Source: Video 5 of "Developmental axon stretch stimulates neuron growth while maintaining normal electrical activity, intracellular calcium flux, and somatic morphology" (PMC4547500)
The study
The authors grow dissociated dorsal root ganglion (DRG) neurons from embryonic day 16 rats, stretch their axons slowly in a motorised bioreactor, and ask whether this resembles traumatic injury, using patch clamp, calcium imaging and cell body morphology.

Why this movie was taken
It belongs to the traumatic stretch-injury group, filmed for comparison with slowly stretched and unstretched cells. DRG neurons on a thin silicone membrane were deformed rapidly by a pressure pulse (40% strain at 30 per second) after 11 days in culture; the pulse is delivered at the 1 min mark. Cells are loaded with Fluo-4AM, a dye that brightens when free calcium rises. Single greyscale fluorescence view showing cell bodies and axons. The methods give 2 images per second and recordings of about 10 min; the exact interval between frames in this file is not stated, and many frames are repeats. No clock or scale bar is visible in the first and last frames.

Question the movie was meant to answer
Does the calcium signal in these neurons change over the recording with a rapid stretch, and if so in which cells and parts of cells, when, and for how long?

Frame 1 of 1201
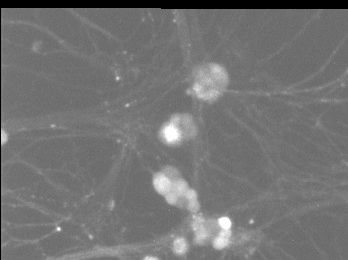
These are embryonic rat sensory neurons after 11 days in culture, with rounded cell bodies, several gathered in ganglion-like clumps, and a mesh of axons, some bundled into fascicles, spread over the silicone membrane. At rest, such neurons are known to hold free cytosolic calcium near 100 nM, over ten thousand times below the level outside, by pumping it out and storing it in the endoplasmic reticulum and mitochondria. A fast stretch could break that balance by tearing the membrane, opening mechanosensitive, sodium or voltage-gated calcium channels, or releasing stores; Fluo-4 should brighten wherever calcium then rises. The experiment asks whether somata and axons respond together, and whether they can clear the load.

The culture is presumably still unstretched, as the pulse comes at 1 min. Most somata show moderate Fluo-4 signal and the axons run smooth and faint, which fits intact, resting neurons, though thin axons also contain little dye. One small round cell in the lowest clump and part of a soma in the middle pair are far brighter. They may already have high calcium, perhaps from poor health, but Fluo-4 is not ratiometric, so heavy loading or overlapping cells could look the same; being near saturation, they could also hide a further rise. Scattered bright puncta along the axons are probably varicosities or debris.

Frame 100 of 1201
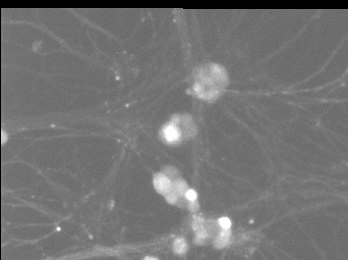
One small round cell near the tapered end of the elongated clump repeatedly loses and regains its resting calcium level, then fails to regain it, while most of its neighbours hold theirs. Its Fluo-4 signal peaks near frame 13, falls by frame 31, peaks again near frame 40, falls by frame 52, then climbs to saturation by about frame 64 and stays there to frame 100. If frames are evenly spaced at 2 per second, this precedes the pulse, and no tissue displacement is visible, so it is probably spontaneous. Two brief cycles before a plateau suggest bursts of calcium entry or store release that finally outpace clearance, from repeated firing or a failing cell. The cell could also be glial: satellite glia of developing zebrafish ganglia show spontaneous transients (PMC10564127).

The lowermost cell of the column in the lowest clump is also active: its signal declines overall but with brief bumps near frames 22, 34, 43, 73 and 79, and the cell above it flickers once near frame 61. Large somata, axons and the upper clump stay level. The unstretched baseline is therefore not silent, and a single-cell rise alone cannot be credited to stretch.

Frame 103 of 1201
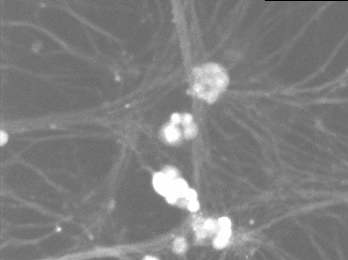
Neurons across the whole field, somata and axons alike, lose control of their resting calcium almost together, the abrupt response expected of the stretch pulse. Between frames 100 and 103 most of the elongated clump saturates with Fluo-4 signal, as do the cells beneath the bright one in the lowest clump, and the three dimmer cells of the middle group brighten strongly. The field is displaced and refocused at the same moment, about 51 s at 2 frames per second, so the pulse has probably just been delivered.

Axon bundles brighten sharply too, the thick ones roughly doubling their signal above nearby cell-free gaps. Refocusing only redistributes light, yet whole strips of tissue across the bundles gain signal while the gaps barely change, so calcium has probably risen along the axons. The simultaneous onset favours a shared trigger over spread. In rat DRG axons stretched at the same strain and rate, Fluo-4 rose about 1.7-fold and needed external calcium (PMC10090399), so entry is likely here; channels or membrane tears could carry it. Bright, intact outlines argue against gross dye loss so far.

The response is uneven: the large upper clump brightens moderately and patchily, and the isolated soma beside the lowest clump only slightly.

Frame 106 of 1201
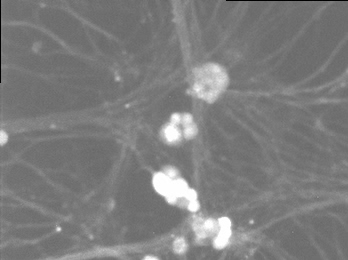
Axons and the less strongly affected somata begin to bring calcium down together, while the worst-hit cells do not visibly recover. By frame 106, about 1.5 s after frame 103, axon bundles have lost about a quarter to a third of their rise, and the two small round cells of the middle group, the upper soma of the elongated clump, the large upper clump and the isolated soma also lose Fluo-4 signal. The right-hand soma of the middle group does not yet fall. That speed is plausible for cytosolic buffering, mitochondrial uptake and membrane and reticulum pumps outpacing an influx that has already slowed. The parallel fall in bundles and somata at different heights makes refocusing an unlikely sole cause.

Most of the elongated clump and the bright column in the lowest clump stay saturated, so calcium could be rising or partly falling there unseen. Their sharp outlines and retained dye argue against large membrane ruptures. No front of brightening moves along the axons; they rose everywhere at once and are now dimming everywhere at once.

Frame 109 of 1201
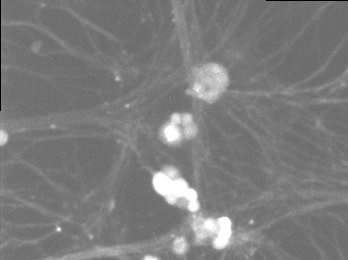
Axons and the less affected somata keep clearing calcium, and recovery now clearly differs between touching cells. In the middle group the two small round cells and the right-hand soma lose more Fluo-4 signal by frame 109, while the left soma they touch keeps a saturated centre about a tenth larger than before the pulse. The central soma of the lowest clump brightens a little. Touching cells moving in opposite directions are hard to explain by refocusing or bleaching alone, which strengthens the reading of real clearance. Probably influx has fallen below pump and mitochondrial uptake in some cells, while in others entry or store release still matches or exceeds it.

Axon bundles have now lost about 40 to 50% of their rise, so axons clear at a pace like the milder somata. In the elongated clump the upper soma and a small cell on the lower edge dim, and the lower end of the bright column in the lowest clump is just leaving saturation. The core of the elongated clump stays saturated, so its calcium cannot be read.

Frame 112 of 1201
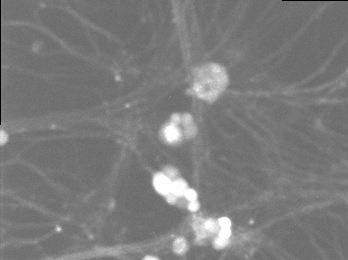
Calcium clearance now reaches some of the most strongly affected neurons, later than in their milder neighbours. By frame 112 the merged, saturated core of the elongated clump resolves into separate cells: the two small round cells at its tapered end stand apart, the endmost one clearly dimmer. The lower cells of the bright column in the lowest clump also begin to leave saturation, although its top cell stays saturated. On an even time base this is about 5 s after the rise, so influx has probably dropped below pump and mitochondrial uptake here too, at least for now. Dye leak could also dim cells, but their rounded, still bright outlines make sudden rupture unlikely.

Axon bundles have lost about half or more of their rise, well ahead of these saturated somata; a thinner compartment has less volume to clear through each area of membrane, though saturation may hide an earlier start in the somata. The left soma of the middle group keeps its enlarged saturated centre while its right-hand partner fades further. The central soma of the lowest clump dims slightly after its small rise. The large upper clump keeps fading, and the isolated soma is almost back to its starting level.

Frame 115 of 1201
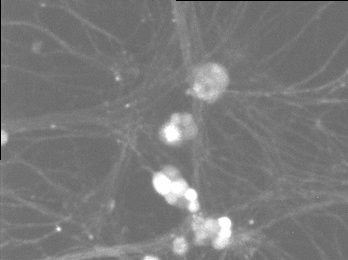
Calcium clearance continues in axons and in the somata already recovering, while a few cells still hold a high load. The central soma of the lowest clump drops noticeably by frame 115, shedding roughly a third of its Fluo-4 rise, and the lowermost cell of the bright column dims further. In the elongated clump the inner soma and endmost small cell fade slightly, but the large soma at the blunt end and the next small round cell stay saturated. The fall is slower than the abrupt rise, as expected if pumps and mitochondria are working through a load after most influx has ended.

Axon bundles keep only about a third to two fifths of their rise, so most axonal calcium has been cleared within about 6 s. The focus has moved, so part of the sharper look of the axons and some dimming of taller somata is optical. No calcium front travels along the axons and no new beading appears. The column's top cell stays saturated, but it was bright before the pulse, so this is not evidence of stretch injury.

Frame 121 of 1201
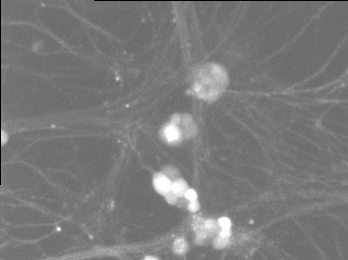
Clearance is now starting to show in the large soma at the blunt end of the elongated clump, one of the cells that had held its load longest. Its saturated area shrinks to well under two thirds by frame 121, mainly on the side facing its neighbours, while the inner soma drops clearly below saturation and the upper soma keeps fading. Axon focus changes little, so optical softening explains less of this than before. The gradual fall, over about 3 s on an even time base, fits pumps and mitochondria outpacing residual entry, though calcium may have begun falling earlier, hidden by saturation.

The lowermost cell of the bright column keeps dimming, while the cell above it stays near saturation and the top cell remains saturated. The left soma of the middle group keeps a saturated core, now close to its pre-pulse size. The central soma of the lowest clump brightens slightly around frame 121, a small bump on a falling trend. The isolated soma is close to its starting level. Axon bundles still carry about a third of their rise and now fall only slowly, so their fast clearance is largely over.

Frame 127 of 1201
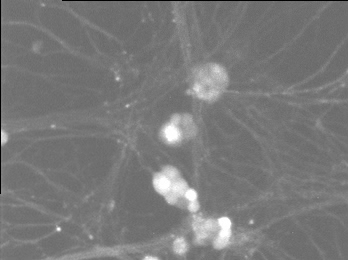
The upper soma of the elongated clump takes up a second calcium load after having largely recovered. Its Fluo-4 signal is still low at frame 123 but has risen sharply by frame 126, about 1.5 s later on an even time base, nearly matching its neighbours. The inner soma and large blunt-end soma it touches dim over the same interval, so refocusing or a shared movement cannot explain the rise. A burst of firing opening voltage-gated calcium channels, or renewed store release, would be fast enough. In other DRG preparations, ATP released from cells can excite neighbours, so a local signal from the injured clump is possible. Clearance is therefore not a stable return to rest in every cell.

The large soma keeps only a round saturated centre, where the cell is probably thickest. The central soma of the lowest clump fades again, while the left soma of the middle group stays saturated at its core. Axons show no distinct rise.

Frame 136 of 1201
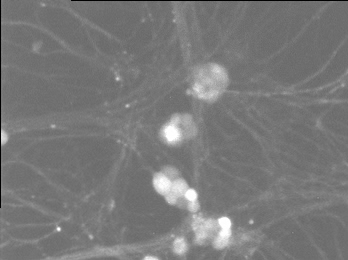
The upper soma of the elongated clump quickly clears its second calcium load. Its Fluo-4 signal is already lower at frame 130 and falls steadily through frame 136, leaving it again the palest of the large cells there. On an even time base this takes about 4 s, slower than the 1.5 s rise, the shape expected of brief entry or store release followed by pumping and mitochondrial uptake. A lasting membrane leak would not let calcium fall so readily, so a short burst of firing or a store release event fits better. Its touching neighbours do not brighten in turn, giving no sign of a signal spreading outward from it.

The lowermost cell of the column in the lowest clump makes its own modest second rise, peaking near frame 133 and falling by frame 136; it was active before the pulse, so its transients may simply be resuming. The large blunt-end soma almost leaves saturation, and the inner soma and endmost small cell fade. The next small round cell, the one that rose before the pulse, stays saturated. Axon bundles ease slowly, keeping about a fifth to a quarter of their rise.

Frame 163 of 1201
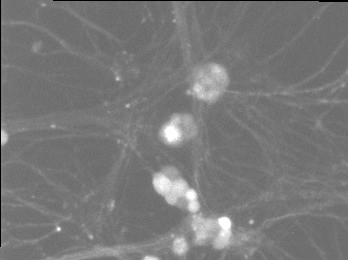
Several cells take up new calcium loads while others are still clearing. Near frame 151 the inner soma of the elongated clump and the middle and lowermost cells of the column in the lowest clump brighten within the same 2 to 3 s, then largely fall back over the next several seconds. At the same time one thin axon leaving the lowest clump brightens along its visible length over about 5 s. Neighbouring axons and bundles do not change, so this is a local axonal calcium rise rather than refocusing. The coincidence suggests a shared input, or the axon may belong to one of these cells; the view cannot trace it.

The endmost small cell then jumps between frames 157 and 163, while its touching neighbour, the cell that rose before the pulse, gradually falls out of saturation. Opposite changes in touching cells argue against refocusing. A thin process beside the elongated clump brightens with the endmost cell and may be its neurite. Channel opening during firing or store release is probable, and the neighbour's plateau was reversible, weakening the idea of failure. The large blunt-end soma keeps clearing; the column's top cell and the left middle soma's core stay saturated.

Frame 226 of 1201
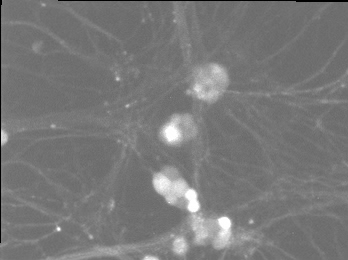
The two small round cells at the tapered end of the elongated clump dip together and reload with calcium together. The endmost cell peaks near frame 169 and falls to a low at frame 190; the inner one leaves saturation and reaches its low at frame 193. Both then climb, the inner cell back to saturation by about frame 202 and the endmost by about frame 211 after a brief dip. The endmost cell turns upward no later than the inner one, so no clear leader can be named; a common input, mutual exchange such as released ATP, or chance overlap of separate episodes would all fit. The inner cell was also active before the pulse, so its cycling may be intrinsic rather than stretch damage, and its repeated recovery weakens the idea of failure.

The inner soma rises again near frames 166 to 169 before clearing, and the column's middle and lowermost cells make a brief paired rise near frame 199. The central soma of the lowest clump and the large blunt-end soma fade slowly. The thin axon leaving the lowest clump loses most of its local rise by about frame 190, while the process beside the elongated clump is again bright by frame 226, in step with the endmost cell. The left middle soma's core and the column's top cell stay saturated.

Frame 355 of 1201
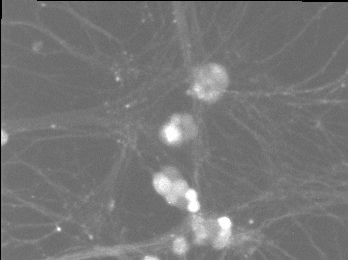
The large somata settle into a slow phase, holding the lower calcium they have reached, while small cells stay active. On an even time base this lasts about a minute. The two small round cells at the tapered end of the elongated clump stay at or near saturation, the inner one's saturated area shrinking and regrowing around frames 244 to 289. Repeated firing, store-operated entry or slow mitochondrial calcium return could sustain such a plateau, and saturation would hide individual bursts.

The middle cell of the column in the lowest clump makes repeated brief rises near frames 235, 253, 277, 292 and 319, several matched by its lowermost neighbour, which suggests shared input or coupling, though light from touching cells overlaps. The lowermost cell alone then takes up a larger load, peaking near frame 307 and clearing in about 10 s. A small cell of the middle group flashes near frame 349. The thin axon leaving the lowest clump brightens again near frame 289, with no rise in nearby bundles, so single axons as well as somata have later calcium rises.

The left middle soma's saturated core, bright since before the pulse, shrinks slightly. Outlines remain intact, with no swelling or sudden dye loss to suggest rupture.

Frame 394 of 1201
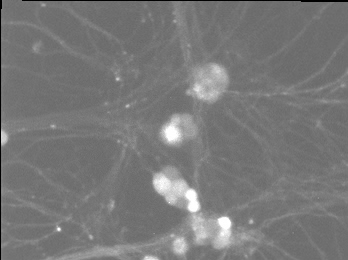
The culture stays in its slow phase over about 20 s on an even time base, with one small calcium transient. The lowermost cell of the column in the lowest clump brightens near frame 382 and is back to its starting level within about 5 s, like its earlier small transients, so brief entry or release is still being cleared promptly there. The inner small cell at the tapered end of the elongated clump draws in its saturated area by about frame 379 and only partly regains it by frame 394, while its endmost neighbour remains saturated almost throughout. The change is slight, but the cells touch and lie in similar focus, so entry or store release has probably eased in one before the other. That favours separate control of calcium in each cell over a shared signal holding both up.

The large blunt-end soma holds level. The left middle soma's core and the column's top cell remain saturated with intact outlines, so any small change there would be hidden. The axons show no new calcium rise or beading.

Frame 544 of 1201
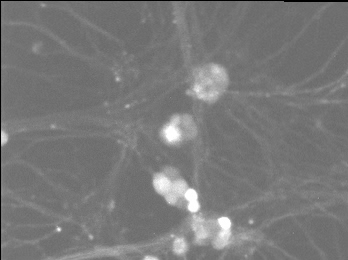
The inner small cell at the tapered end of the elongated clump reverses its partial clearance and takes up calcium again. Its saturated area stays reduced through about frame 424, then spreads gradually from about 439 onward and is clearly broader by frame 544. The slow return over tens of seconds suggests a gradual shift between entry and clearance; renewed firing or store release would fit, with store-operated entry, known in DRG neurons to raise excitability (PMC5742109), probably helping to sustain it. Whether stretch contributes is unclear, as this cell was active before the pulse. Its endmost neighbour stays saturated, so any exchange between them would be hidden.

Other cells show brief, scattered calcium transients: a small cell of the middle group near frame 412, the upper soma of the elongated clump near 433, the small cell on that clump's lower edge near 475, the soma beside the central one in the lowest clump near 523, and the column's lowermost cell repeatedly. Most clear within about 5 s, so these cells still remove short loads quickly. The large blunt-end soma holds level over roughly 75 s. The left middle soma's core and the column's top cell remain saturated with intact outlines. Axons show no calcium wave or new beading.

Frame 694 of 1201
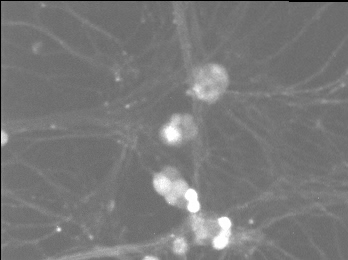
The lowermost cell of the column in the lowest clump escalates from brief transients to a sustained calcium load. Its Fluo-4 signal rises in steps from about frame 556, peaks near frame 589, about four minutes after the presumed pulse, and largely clears by frame 625. It climbs again from about frame 628, stays high with fluctuations through frame 670, and reaches saturation by about frame 688. Repeated partial recoveries make a membrane left leaking since the stretch an unlikely cause. Summed bursts of firing or store release, coming faster than the cell can clear them, are more probable, perhaps in a cell made more excitable by injury, though this cell was already active before the pulse.

The endmost small cell of the elongated clump partly clears from about frame 610 to 643, then saturates again by frame 646, after the column cell has begun its second climb. ATP release could link them, but the central soma between them brightens only slightly and briefly, and independent episodes fit equally well. The larger somata of the elongated clump hold steady, the left middle soma keeps a slightly smaller saturated core, and axons show no calcium wave or new beading.

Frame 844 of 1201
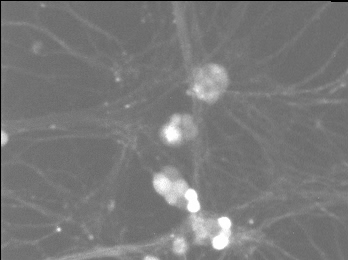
The lowermost cell of the column in the lowest clump sustains its late calcium load instead of clearing it, staying at or near saturation with Fluo-4 signal from frame 694 to 844, about 75 s on an even time base. It eases very slightly between about frames 720 and 810 and then fills in again. Its first load had begun to clear within seconds, so a single short firing burst is now an unlikely cause. Repeated firing, store-operated entry or slow calcium return from mitochondria could sustain it, as could failing clearance in an injured cell; saturation hides which. The cell's rounded, sharp outline gives no sign of rupture.

The cell between it and the column's top cell shows brief rises near frames 745 and 799, and the central soma of the lowest clump flickers near 784, but neither is held up. A small cell of the middle group flashes near frame 841. Both small round cells of the elongated clump stay saturated, while its larger somata hold steady. Sustained loads are thus confined to a few cells, several of which were active or bright before the presumed pulse, so duration alone does not identify stretch damage. Axons show no calcium wave or new beading.

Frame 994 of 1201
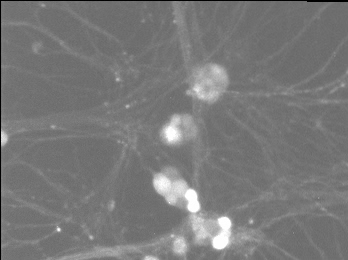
The culture holds a split steady state over about 75 s on an even time base, with no soma starting or ending a sustained calcium load. The lowermost cell of the column in the lowest clump keeps its Fluo-4 signal saturated, so its late load has now lasted about 150 s, and both small round cells of the elongated clump also remain saturated. Calcium entry or release probably still matches clearance in these cells, although saturation could hide bursts or partial recovery. Their compact outlines and retained dye argue against lysis more than seven minutes after the presumed pulse.

The central soma of the lowest clump flickers repeatedly, with small, brief rises near frames 853, 916 and 952, and sits slightly above its level of two minutes before; short bursts of entry or release that it clears within seconds would fit. The larger somata of the elongated clump hold their lower level, with touching cells still at different set points. The left middle soma's saturated core shrinks by about a fifth while its neighbours stay level, so it may be slowly clearing or losing dye. Axons remain smooth, without a calcium wave or new beading.

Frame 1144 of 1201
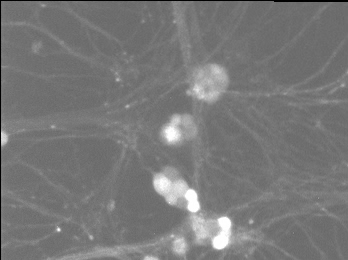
The culture stays in its split steady state for about another 75 s on an even time base, with sustained loads unchanged and brief transients continuing around them. The column's lowermost cell and both small round cells of the elongated clump keep saturated Fluo-4 signal. The column cell's late load has therefore lasted almost four minutes, far longer than its first took to start clearing. Continuing entry or release is probably still balancing removal, although saturation would hide oscillations or a partial fall.

The two small cells of the middle group each flash once, the left-hand one near frame 1024 and the right-hand one near frame 1069. Each rises within about 1.5 s and is mostly back in 3 to 5 s, without the other joining in, so these are real single-cell calcium transients, not focus changes. The central soma of the lowest clump keeps flickering, and the lower soma of the elongated clump is slightly raised from about frame 1000 to 1060. The left middle soma's saturated core keeps shrinking. More than eight minutes after the presumed pulse, somata keep their outlines and dye, and the axons show neither a calcium wave nor new beading, so delayed lysis or axonal breakdown is not evident.

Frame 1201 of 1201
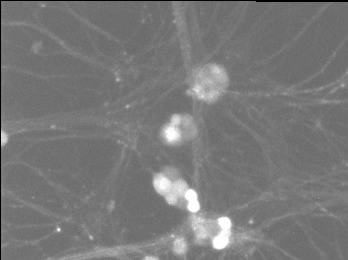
The culture ends in the same split state, with sustained loads unchanged over the last half minute or so on an even time base. The column's lowermost cell and both small round cells of the elongated clump keep saturated Fluo-4 signal, so the column cell's late load lasts at least four minutes and its end is never seen. The left-hand small cell of the middle group brightens gradually from about frame 1160 to the end while its right-hand partners stay level, so a modest single-cell calcium rise is more likely than a focus change. The central soma of the lowest clump flickers again.

Across the recording, the presumed pulse produced one abrupt calcium rise shared by nearly all somata and by axons throughout the field. Axon bundles lost more than half of it within about 6 s, and most somata began clearing within seconds, so lasting membrane rupture is an unlikely general cause. Bundles and several large somata settled slightly above their starting level, which a focus shift or incomplete recovery could explain. Later rises were scattered among single cells and one thin axon, and some cells were active beforehand, so they cannot be firmly credited to stretch. No travelling axonal wave was resolved, because the axons rose everywhere within one sampling step.

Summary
Sensory neurons keep cytosolic calcium low by pumping and storing it, and Fluo-4 brightens when that balance fails. Times assume 2 frames per second. The baseline was not silent: one small round cell of the elongated clump cycled twice and then saturated at about 32 s, and the lowest column cell showed brief transients. At about 51 s (frames 100 to 103) somata in separate clumps and axons across the field brightened together as the field was displaced, presumably at the stretch. Thick axon bundles roughly doubled their signal above nearby gaps and lost more than half of that rise within about 6 s. Somata began dimming within 1.5 to 2 s in milder cells and from about 5 s in more strongly loaded ones, as expected if influx stopped and pumps and mitochondria cleared the load. Several large somata and the bundles settled slightly above their starting level. Later rises were individual: the upper soma of the elongated clump at 63 s, the inner soma at about 75 and 84 s, one thin axon at about 75 and 145 s, the two small cells from about 80 s and largely saturated after 105 s, and the lowest column cell in repeated transients, then escalating from about 280 s and saturated from about 345 s to the end. Short flashes in other cells continued throughout. Somata kept their outlines and dye.

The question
Yes, with limits on attribution. Calcium rises abruptly in nearly all somata and in axons with the presumed stretch (frames 100 to 103) and mostly falls over seconds to tens of seconds (frames 106 to 163). The large upper clump responds moderately and the isolated soma beside the lowest clump only slightly. The axonal rise is not refocusing, because whole strips of tissue gain signal while cell-free gaps barely change. It agrees with rat DRG axons stretched at the same strain and rate, which brightened about 1.7-fold and only with external calcium (PMC10090399). The slowly stretched companion movie shows no comparable step in field signal. Three small cells hold high signal late (frames 694 to 1201). The left middle soma and the column's top cell were already saturated in frame 1, so their brightness is not failed recovery from stretch. The inferred pulse time, pre-pulse activity, saturation, small focus shifts and the lack of an unstretched control here limit attribution, especially of the later rises.

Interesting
First, axons and somata respond together, yet touching somata differ in size of response and recovery. They may differ in mechanosensitive channels, clearance or local strain. The difference is clear and its cause unknown; bead-based strain mapping, calcium-free medium, Piezo2 or sodium channel block, and subtype staining afterwards could separate these. Faster imaging would show whether axons or somata rise first.

Second, small cells show repeated transients and loads lasting minutes. The inner small cell and the lowest column cell were both active before the pulse, so this may be an intrinsic cycle, or they may be glia; satellite glia in developing zebrafish ganglia have spontaneous, partly Piezo1-dependent transients (PMC10564127). I am confident of the repeated rises, not of the cell type or mechanism. Unstretched recordings, a ratiometric or low-affinity dye, patch clamp and neuronal or glial markers would help.

Third, some rises coincide: the inner soma, two column cells and one thin axon near frame 151, the two small cells reloading together from frame 190, and paired column transients up to frame 292. Shared input, released ATP or gap junctions could link them, but many other events are solitary and light from touching cells overlaps, so confidence is low. Apyrase, purinergic and gap junction blockers and correlation across many cell pairs would test it.

